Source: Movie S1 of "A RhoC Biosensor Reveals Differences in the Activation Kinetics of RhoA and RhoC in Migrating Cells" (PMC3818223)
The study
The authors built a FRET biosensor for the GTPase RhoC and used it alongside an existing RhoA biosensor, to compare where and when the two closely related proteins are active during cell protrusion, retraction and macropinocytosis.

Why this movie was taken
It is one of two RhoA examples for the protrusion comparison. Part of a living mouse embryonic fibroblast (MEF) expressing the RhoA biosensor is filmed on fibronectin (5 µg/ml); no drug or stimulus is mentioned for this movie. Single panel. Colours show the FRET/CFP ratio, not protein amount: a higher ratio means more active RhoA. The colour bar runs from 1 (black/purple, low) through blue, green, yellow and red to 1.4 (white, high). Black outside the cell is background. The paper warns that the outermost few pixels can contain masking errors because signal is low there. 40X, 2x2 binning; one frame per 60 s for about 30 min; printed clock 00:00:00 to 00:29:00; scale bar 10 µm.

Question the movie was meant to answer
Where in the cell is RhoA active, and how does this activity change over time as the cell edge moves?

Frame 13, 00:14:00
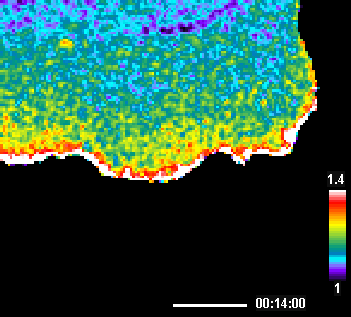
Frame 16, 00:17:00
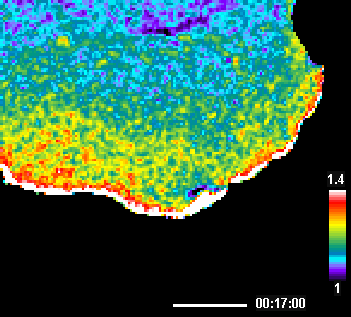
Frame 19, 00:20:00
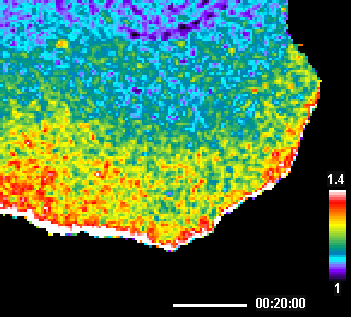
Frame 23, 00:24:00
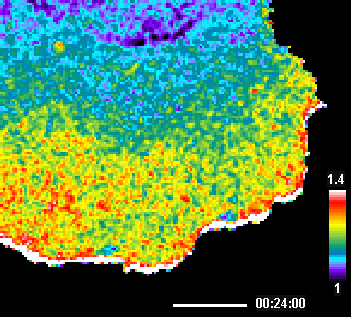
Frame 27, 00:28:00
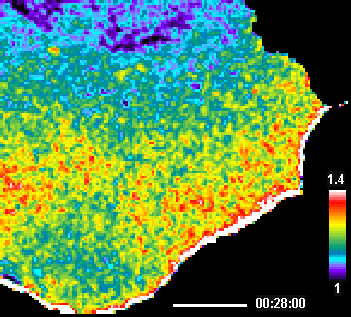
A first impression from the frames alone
The RhoA-active lamella seems to fill only ground gained after about 8-11 min, with its inner border near the old cell edge. Seen: from about 17 min to the end, the inner limit of elevated ratio hardly moves relative to the field. By eye it lies close to where the steady stretch's edge stood at about 8-11 min, and it is deeper behind that stretch than behind the central lobe. The notes recorded a fixed border but not this match. Known: lamellae differ from the cell body in thickness, adhesion age and actin architecture. Inference: the cell may mark lamella built in this spreading phase, through adhesion-bound GEFs or slow GAP/GDI shutdown, so the boundary records a past edge position. Alternatively, new lamella is thinner and holds proportionally less cytosolic inactive sensor. The later quiet patch inside the same lamella means age or thinness alone cannot set RhoA activity.

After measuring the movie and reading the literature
High-ratio lamella covers mostly ground gained after ten minutes
In one crawling fibroblast the wide band of raised RhoA sensor signal stays behind a nearly fixed line about where the cell edge stood ten minutes into the film, but the line need not be an imprint of that edge, and other newly gained ground did not behave the same way.

First the limits: this is one cell in one of five movies examined. The tests that would settle the cause (volume marker, paxillin, non-responsive sensor, more cells) cannot be run on this file.

The fibroblast's edge first wavers and fills a notch, then from about 11 min pushes out faster. The reader proposed that the wide zone of raised RhoA ratio fills only ground won after 8-11 min, with its inner border at the old edge.

The central picture holds. I recovered ratios from the colour bar at native resolution. Kymographs show a nearly horizontal inner border while the edge moves away. At depths of 13-21 µm the ratio hardly changes from 16 to 29 min, although single columns drift up to 0.4 µm/min. The border lies within about 1 µm rms of the 8- or 10-min edge, depending on threshold. On the left, 92-97% of ground won after 10 min exceeds 1.20 at 18-25 min, against 3-15% of older ground; by 29 min this falls to 66% as a quiet patch spreads. A constant-width band behind the edge cannot produce this.

The stronger claim, that the border copies a particular former edge, is not established. The best time moves with threshold, and the edge lingered there from 4 to 10 min. A tilted line follows the border better than the 10-min contour, the 8-9 min contours match best after a sideways shift, and the more distant 14-min contour has the closest shape. "Only new ground" breaks at the right corner, where about a third of late hot area is old territory.

Newness alone does not make lamella hot. Ground won at 1-4 min cooled to about 1.15; ground won at 23-25 min stayed at 1.18-1.20; ground won at 10-16 min held 1.21-1.25 for 13 min or more. That persistence would fit anchored activators or slow shut-off, and equally a stationary boundary between thin lamella and thicker interior. The step is 8-10%, while the paper's T19N sensor still gave 15.7% on vesicles, and thickness with imperfect background can create gradients.

None of the four other opened movies shows the border. New ground is barely higher in S2, higher in S3, lower in S4.

The paper displays the hot lamella in Figure 2A, describes the narrow edge band, and analyses only 4.6 µm moving with the edge. Broad lamellar RhoA gradients are known. I judge this a real single-cell pattern of a familiar kind; edge memory is possible but unproven (about 10%).

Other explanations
(1) Ground-bound memory (adhesion-bound GEFs or slow GAP/GDI shut-off set by edge passage), about 10%. For: the 10-13 min cohort reads 1.21-1.23 from 13 to 29 min and the 14-16 min cohort 1.21-1.25; weak partial correlation with passage time. Against: a tilted plane does as well; the 17-19 and 20-22 min cohorts fall from 1.262 to 1.219 and from 1.247-1.250 to 1.190-1.219; old ground becomes hot at the right corner; no repeat in S2.
(2) Mainly thickness or background artefact without a change in RhoA activity, about 32%. For: the step is only about 8-10%; the paper's T19N RhoA control still gave 15.7% on vesicles; uneven thickness with imperfect background makes false gradients (PMC8418531). Against: established ground loses ratio after 25 min without the edge returning to it, though local thickening cannot be excluded; other, presumably thin margins in Figure 2A are not equally hot; a T17N Cdc42 sensor gave a flat profile (PMC4766498), but that is another sensor.
(3) Constant-width or edge-diffusion band alone, about 3%. Against: hot depth grows while the border stays. Distance from edge explains ratio as well as passage time at 14-18 min (R2 0.59-0.62), but only 0.03-0.14 at 27-29 min.
(4) Chance coincidence of position, about 2%; quite possible for detailed shape.

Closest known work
Nearest: PMC4766498 (passages opened): a broad RhoA gradient several µm inward from the edge of REF52 fibroblasts, linked to the lamella. Same zone. Left as new here: in one MEF the inner limit stays nearly fixed while the edge advances about 20 µm; no cause is shown. PMC2535565 (passages opened): the lamellipodium/lamellum boundary advances to new focal adhesions; actin flow near the edge, not RhoA. PMC8418531 (passages opened): false ratio gradients from thickness, noise and background; a methods rival. PMC2603592 (passages opened): outer and inner rings of high RhoA signal in HeLa cells; different geometry. PMC13068432 (passages opened): DLC1 controls Rho deactivation and lamella size; passages seen have no edge-history analysis. PMC3818223: source paper. The standard earlier RhoA sensor papers (the source paper's references 9 and 10) were not opened.

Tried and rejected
Two-level step fits per column: similar positions to about 25 min, then unstable once the quiet patch formed. Profile cross-correlation for drift: ill-conditioned, isolated jumps up to 4 µm, not used; fixed-depth levels used instead. A specific contour-shape match: rejected by lateral-shift and tilted-line controls. 'New ground is hot' as a rule: rejected by the 1-4 and 23-25 min cohorts and by S4; S2 barely differs. Searches for an edge-history RhoA border found none, in open titles and abstracts only.

